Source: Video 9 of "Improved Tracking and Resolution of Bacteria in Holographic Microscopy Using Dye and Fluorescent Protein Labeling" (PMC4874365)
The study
The authors use a custom off-axis Mach-Zehnder digital holographic microscope (100x, NA 0.7 objectives) to image bacteria and microalgae, and test what dyes or a fluorescent protein do to amplitude and phase images. Holograms are recorded and then reconstructed numerically at chosen depths.

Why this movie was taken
It is the unlabeled control for a test in crowded samples, to be compared with a culture expressing the cyan fluorescent protein Cerulean at the same density. Filmed are live Escherichia coli (control strain AW405, no dye, no fluorescent protein), about 10^8 cells/mL, in a chamber about 0.8 mm deep, at room temperature under 488 nm laser light. Single panel, greyscale: grey level is reconstructed phase (related to cell thickness times refractive index difference from the medium), not fluorescence. Light from the whole chamber depth contributes to each hologram. Not stated for this movie: frame interval, reconstruction depth, and scale; there is no printed clock or scale bar.

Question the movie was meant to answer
What can be made out of individual cells in a dense unlabeled culture in phase, where in the field, and does their appearance or position change over time?

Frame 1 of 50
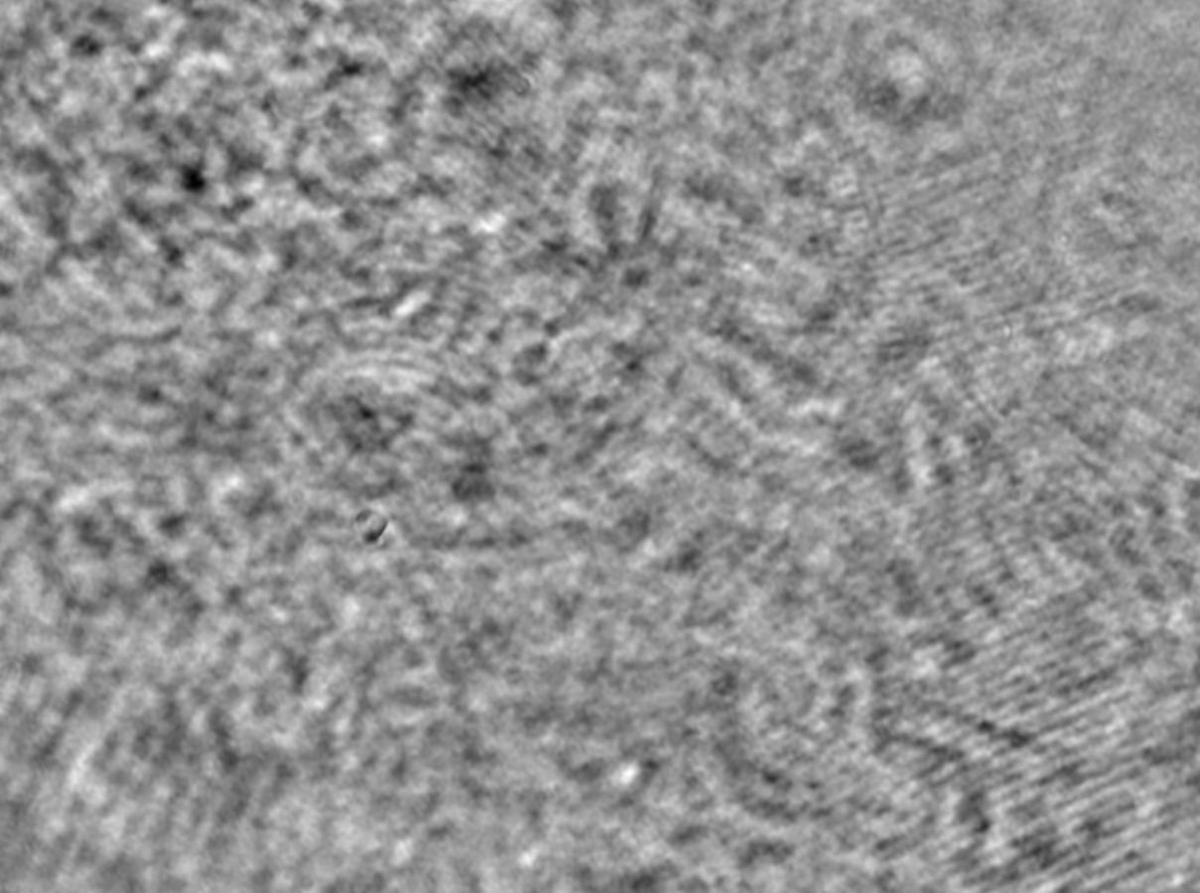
The system is a crowded suspension of Escherichia coli AW405, rods about 1 µm wide and 2-3 µm long. In other work, this strain swims by bundling its rotating flagella into runs broken by tumbles, at roughly 20 µm/s when energised; whether these cells swim cannot be judged from one frame. With no dye or fluorescent protein, a cell's only contrast here is its protein- and nucleic acid-rich cytoplasm, which slows light slightly relative to the medium. A body so thin should delay 488 nm light by only a fraction of a wavelength. At 10^8 cells/mL through 0.8 mm, each 100 µm square of field would have about 800 cells stacked along the light path, so their scattered waves overlap. The experiment asks whether that weak native contrast singles out individuals, as a baseline for Cerulean-expressing cells.

At this moment most cells are not resolvable: the population appears as mottled phase, coarsest in the upper left. One short, bright, oblique rod left of centre is the best candidate for a cell near focus, and a few compact bright or dark spots could be others. Concentric rings below it probably come from out-of-focus scatterers. The tiny sharp-edged ring lower down may be debris; whether it stays put will help decide.

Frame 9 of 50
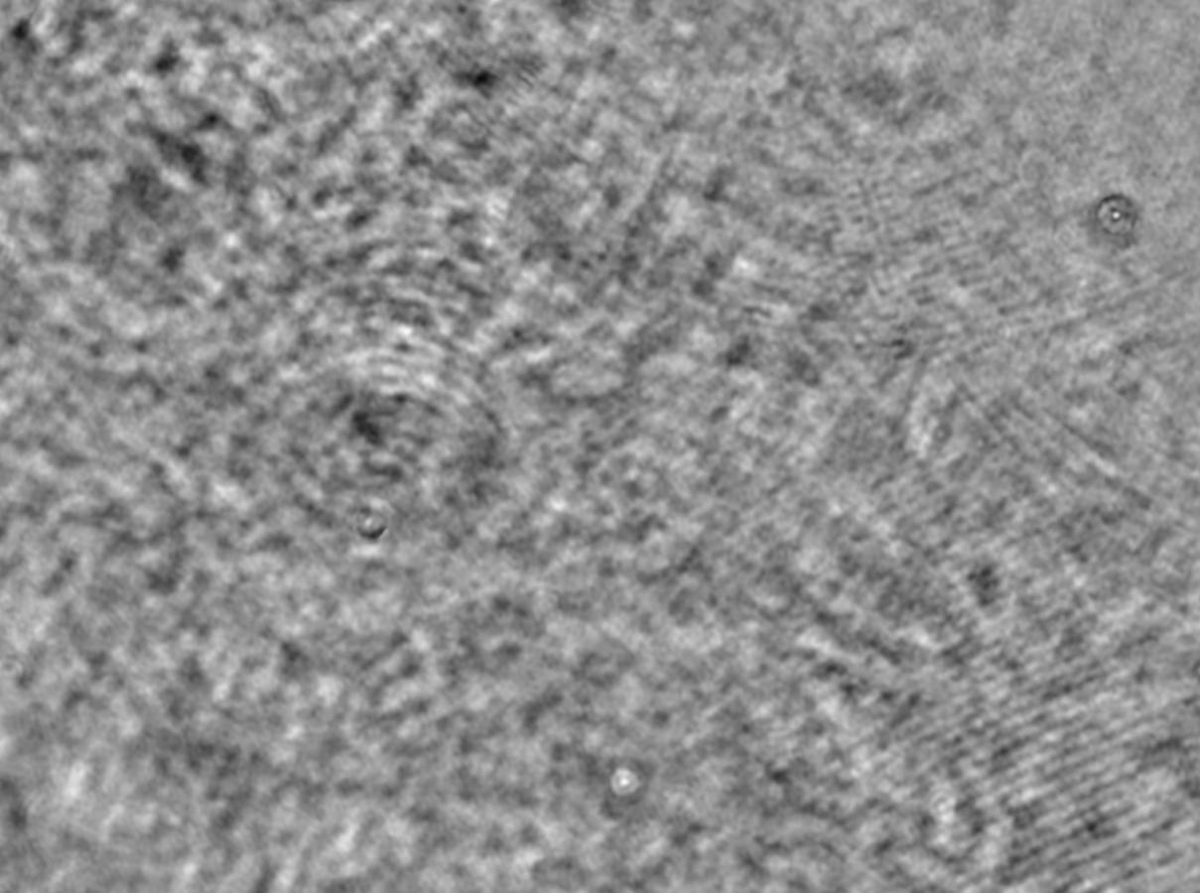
The suspended population rearranges gradually: most of the mottle carries over from one frame to the next, and some frames repeat exactly, but the pattern's correlation falls from about 0.8 between successive distinct frames to about 0.5 over five frames. This is expected when many cells at different depths move and their scattered waves re-interfere. Swimming, Brownian motion and flow could all do this, and without a frame interval no speed can be assigned. The oblique rod I favoured is gone by frame 2, with a compact bright spot just below its place at frames 2 and 3. It was either a cell that moved or tipped, or a chance bright overlap.

Two compact objects are better candidates for individual cells because they hold position. The one at lower centre changes from elongated to a round bright spot, as a rod might when it tips end-on while probably held at a surface. The other, at upper right, is absent at first, appears by frame 2, nearly fades at frames 3 and 4, then persists as a ringed spot, perhaps a cell settling near focus. Debris could mimic either.

The sharp-edged ring nearly fades at frame 6 and returns at 9 in exactly the same place, which suggests a fixed speck whose contrast varies, or something attached. The broad rings also keep their centre, suggesting a fixed scatterer or optical blemish rather than free cells.

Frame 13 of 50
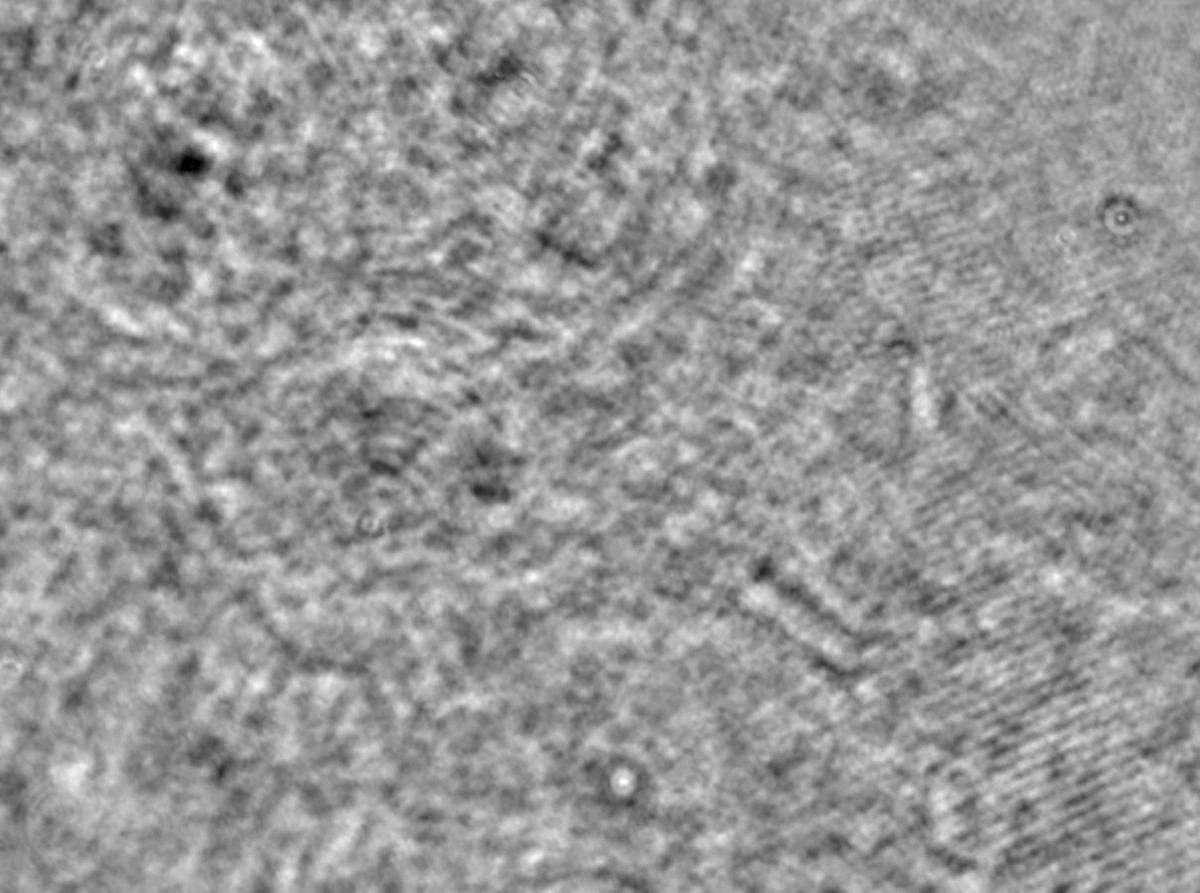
Two rod-shaped bodies, probably individual cells, have come close enough to the reconstructed plane to stand out from the crowd. The longer, lying obliquely right of centre, emerges from a faint streak at frame 10 to a bright body with dark flanks by frame 12. Both its ends then lie roughly a third of its length farther toward the upper left than those of the streak, and it shifts only slightly more by 13 while keeping its angle. It probably arrived lengthwise while changing depth, although the streak is too faint to be sure it is the same cell. The shorter, upright one above it sharpens where a faint patch already lay, without sideways travel. That suggests a small change in depth or tilt, perhaps while held at a surface, though chance overlap of scattered waves could mimic it. The shorter rod's proportions suit a single E. coli; the longer one could be a dividing or elongated cell, or two end to end.

The lower-centre spot stays within a fraction of its width and remains compact, still consistent with an end-on cell. The sharp-edged ring has nearly vanished again by frame 12, still in the same place, so its contrast varies while its position does not: a fixed speck crossed by changing waves, or a tethered cell moving in depth. The surrounding mottle keeps rearranging, so most cells remain unresolved.

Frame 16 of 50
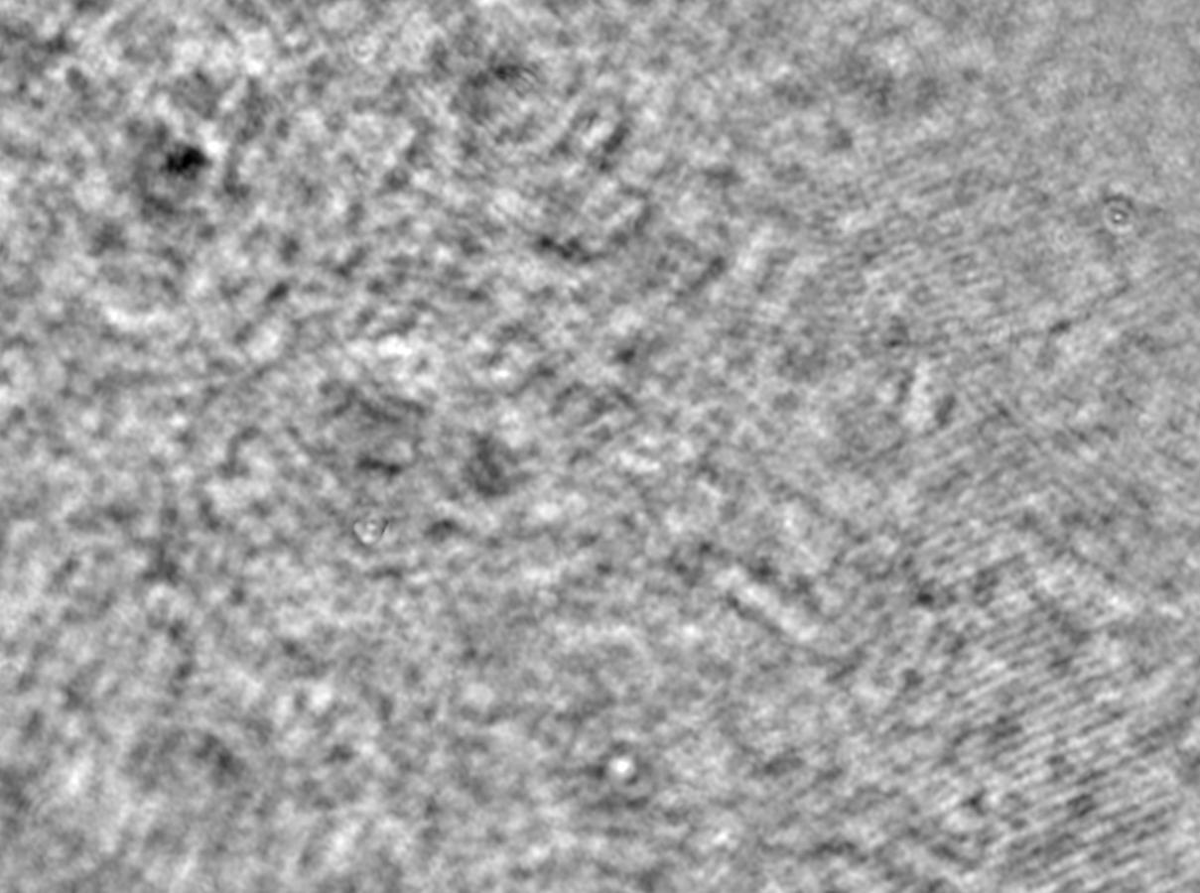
The longer oblique rod shifts along its own long axis, toward its upper-left end, by roughly a fifth of its length between frames 13 and 16, while nearly keeping its angle. This weakens my suggestion that a surface holds such bodies in place, at least for this one. Lengthwise travel is what a swimming *E. coli* would show, since the flagellar bundle pushes along the body, but slow drift could do the same. The rod's dark flanks also fade, so it is probably changing depth as well.

The lower-centre spot creeps upward by about half its own width, so it is not firmly fixed either. The upright rod stays put and blurs slightly, and the mottle as a whole shifts far less than the spot, which argues against movement of the whole field by this amount, though not against local flow past attached cells.

The ringed spot at upper right barely shifts, but its core turns dark at frame 14 and bright again by 16. The sharp-edged ring regains contrast in place. Both could be bobbing in depth near focus, though changing overlap with neighbours' waves could also do this. The unresolved majority keeps reshuffling around them.

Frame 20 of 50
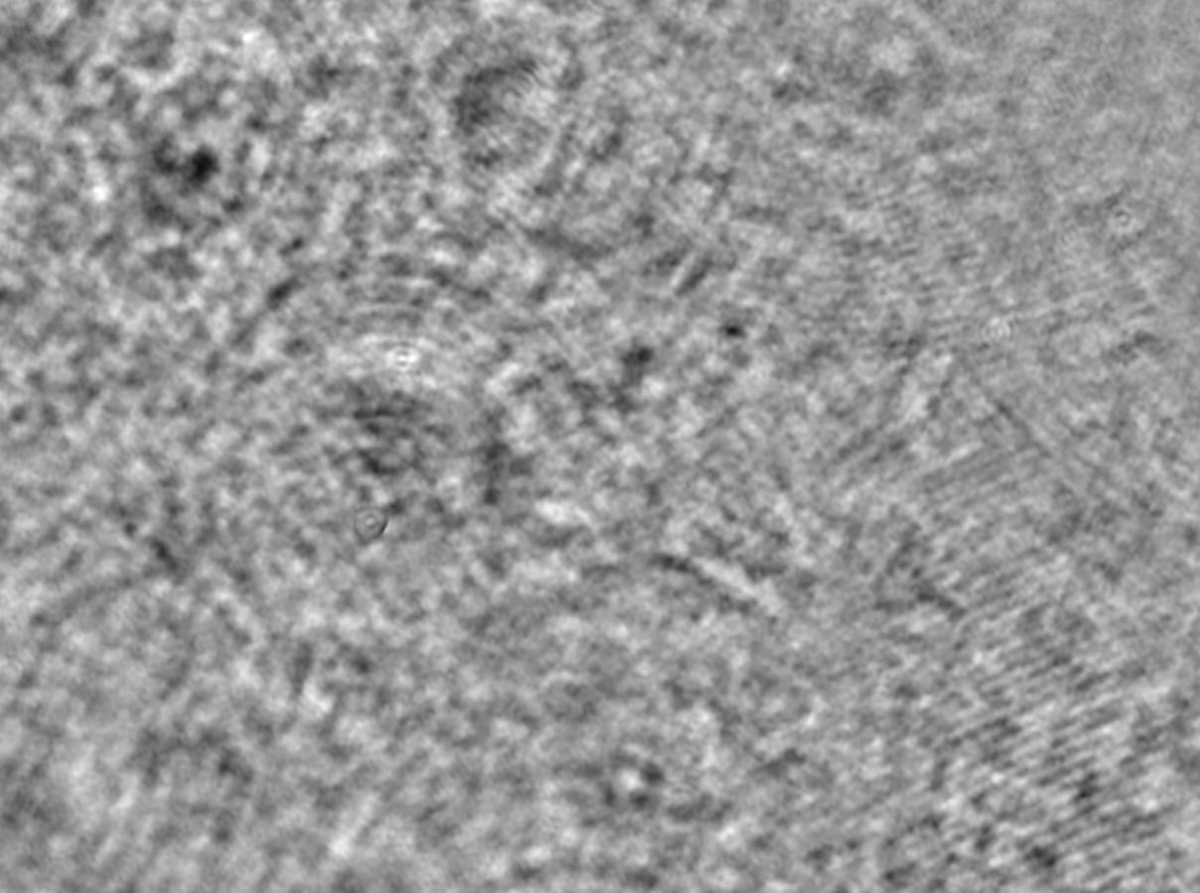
The longer oblique rod keeps sliding lengthwise toward its upper-left end through frames 17 and 19, and by frame 20 has thinned to a faint, slightly flatter-lying streak, part bright and part dark. This cell is probably changing depth or tilting as it travels. Its shift per frame is small, so a weak swimmer, or a cell drifting along its axis, fits as well as a flagellar run.

The lower-centre spot now moves the other way, down and slightly right, undoing its earlier creep while dimming. The dark spot at upper left makes a similar small excursion, down and right, over the same frames. A reversal shared by objects so far apart suits a slight movement of the sample or fluid better than independent jiggling, and the long rod advances against it, which favours self-propulsion a little. The upright rod fades in place.

The ringed spot at upper right darkens at its core by frame 19, then turns pale and faint, consistent with a change in depth or in the waves overlapping it. Near the centre of the broad rings a compact bright spot shows a small ring by 20. It lies about half its width lower than at 16 and has crept downward since about frame 12, so it is a mobile object, perhaps a cell, and not an optical blemish. Most cells still remain unresolved.

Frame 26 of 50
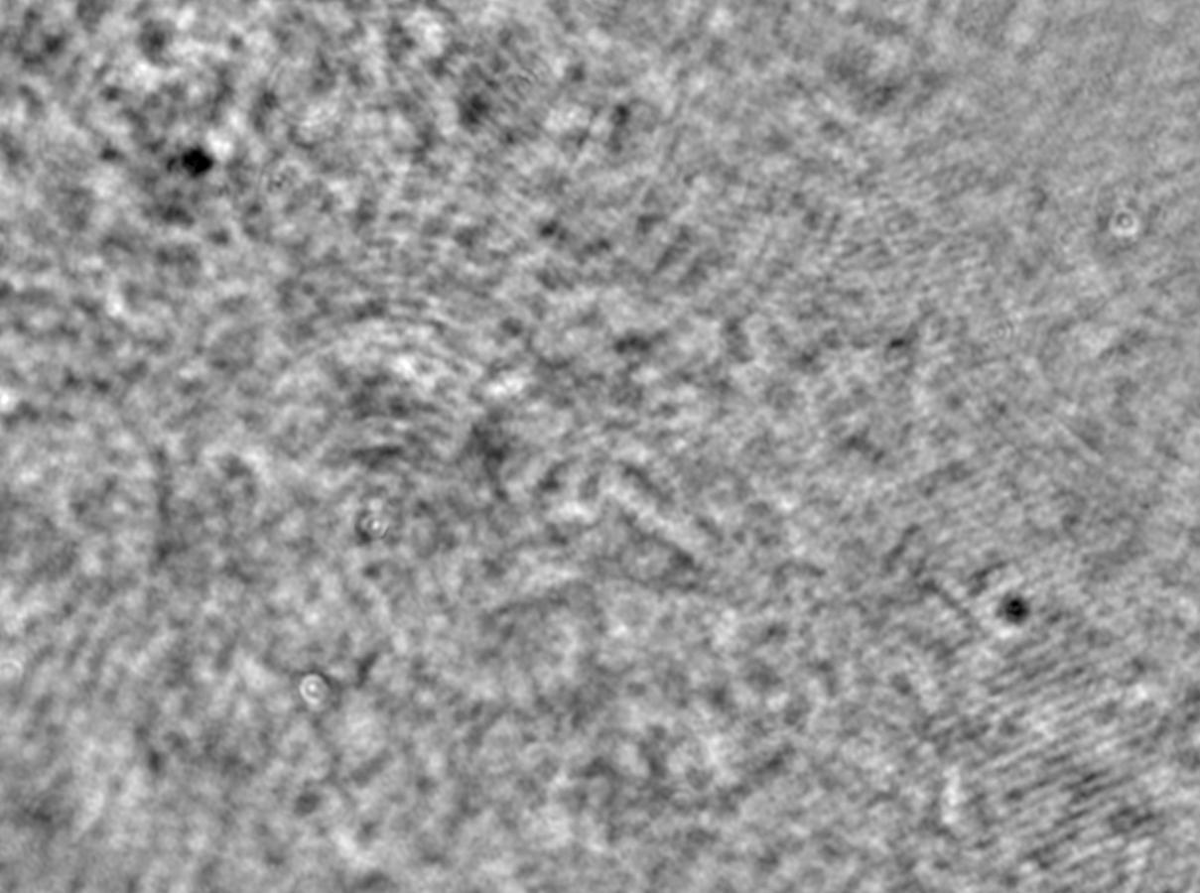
The longer oblique rod keeps advancing toward its upper-left end, by nearly a body length between frames 20 and 26. That is faster than before, and it returns as a clearer, slightly steeper bright body with a dark flank. Such persistent lengthwise travel, with small changes in depth or tilt, favours weak swimming over random jiggling, though axial drift remains possible.

Other probable cells enter and leave visibility without travelling far. A compact dark spot appears at lower right by frame 25 and deepens in place by 26, while at lower left a faint bright patch sharpens abruptly into a ringed spot at 26. Either could be a rod arriving near focus, perhaps end-on. The sudden ring shows that a compact body can take on this look within a single frame, so a ring alone does not mark a speck in the optics. The lower-centre spot fades out by 25.

At upper right, the nearly fixed spot's ring widens at 23 and tightens around a bright core by 26, consistent with movement in depth. The dark spot at upper left stays within a fraction of its width and sharpens, so it may be a surface-held cell or debris. The crowd remains unresolved.

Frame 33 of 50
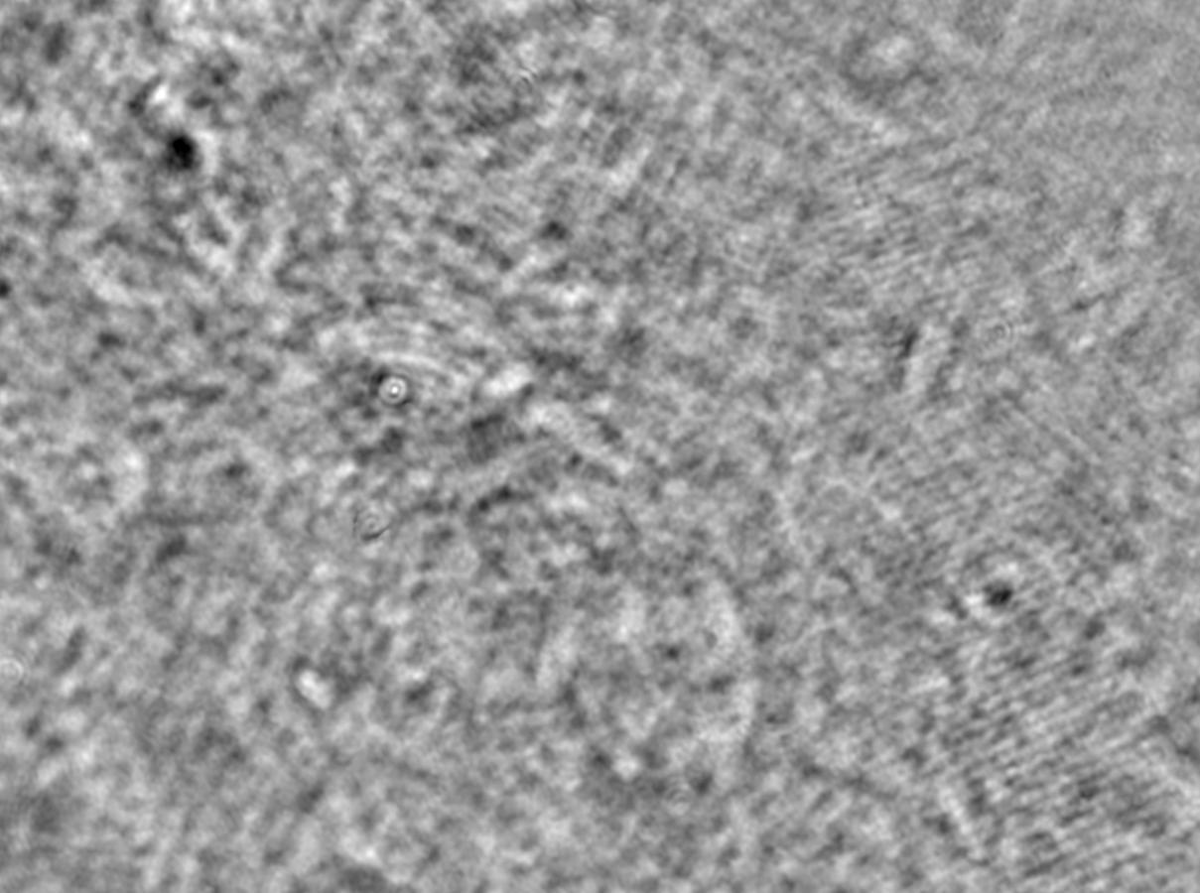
The longer oblique rod keeps travelling toward its upper-left end, covering about another body length while fading into the mottle. The two compact dark spots, at upper left and lower right, also creep the same way, but by less than their own width and by nearly the same amount although they lie at opposite sides of the field. A slight shift of sample or fluid explains them, but the rod goes about five times as far. A faster local flow remains possible; weak swimming fits well.

The compact bright body inside the broad rings moves the opposite way, downward by nearly its own width since frame 26, and briefly shows a sharp ring at 33. It crosses the broad rings rather than marking a fixed point in them, so it is a second mobile candidate, a cell seen nearly end-on or a drifting particle. Opposed motions in one field argue against a single flow carrying everything.

A short rod near the lower right edge swings from upright to oblique by frame 28 while holding its place, as a tethered or Brownian-rotating cell might. Another short, upright one emerges at right by frame 32, close to where the earlier upright rod faded, so it may be the same cell nearing focus again.

The lower, sharp-edged ring peaks at 32 and fades without moving, as a fixed speck would when the crowd's overlapping waves change its contrast.

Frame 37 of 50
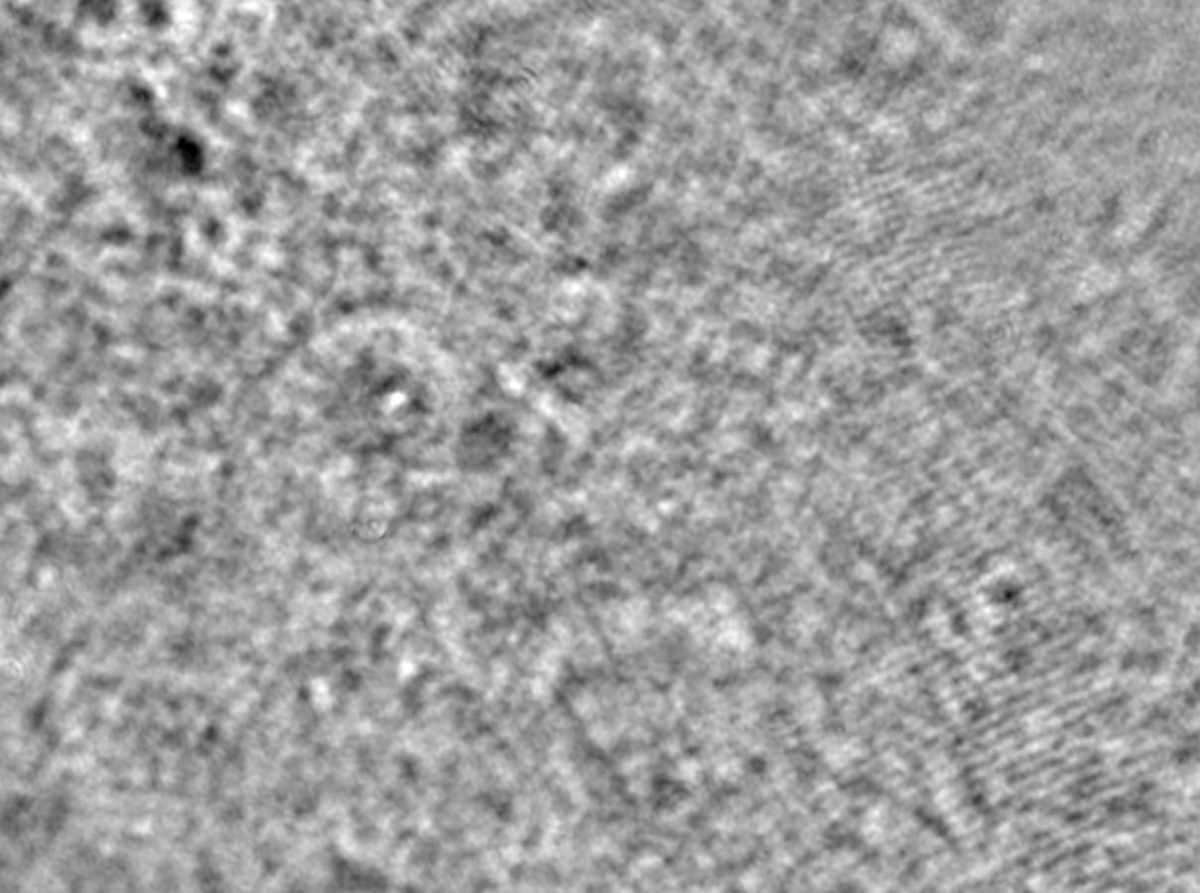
At least three compact objects, probably cells or debris in the sample, now creep together to the right by less than their own width: the dark spots at upper left and lower right, and the bright spot at lower left. The two dark spots thus reverse their earlier creep, so a slow back-and-forth drift of fluid or sample fits better than steady flow. The long oblique rod, blurred by the mottle at frames 34 and 36, is clearer at 37. It has advanced by nearly half its length toward its upper-left end, against that creep, and its slant is a little steeper. Holding its course while the others reverse favours weak swimming, although it now overlaps a stationary bright patch, which makes its front end uncertain.

The compact body inside the broad rings continues downward by about half its width, against neither a fixed background nor in step with the three creeping spots. It carries a small ring at 36 and is a plain bright spot at 34 and 37, so a mobile cell or particle changing depth, or crossed by changing waves, fits better than a speck in the optics. The sharp-edged ring below it also sharpens at 36 and softens at 37, but it does not move and remains the best case for a fixed speck.

The upright rod at right fades in place by 36, probably leaving focus, while a small dark-cored spot appears below the upper-left one and persists. The surrounding crowd remains unresolved.

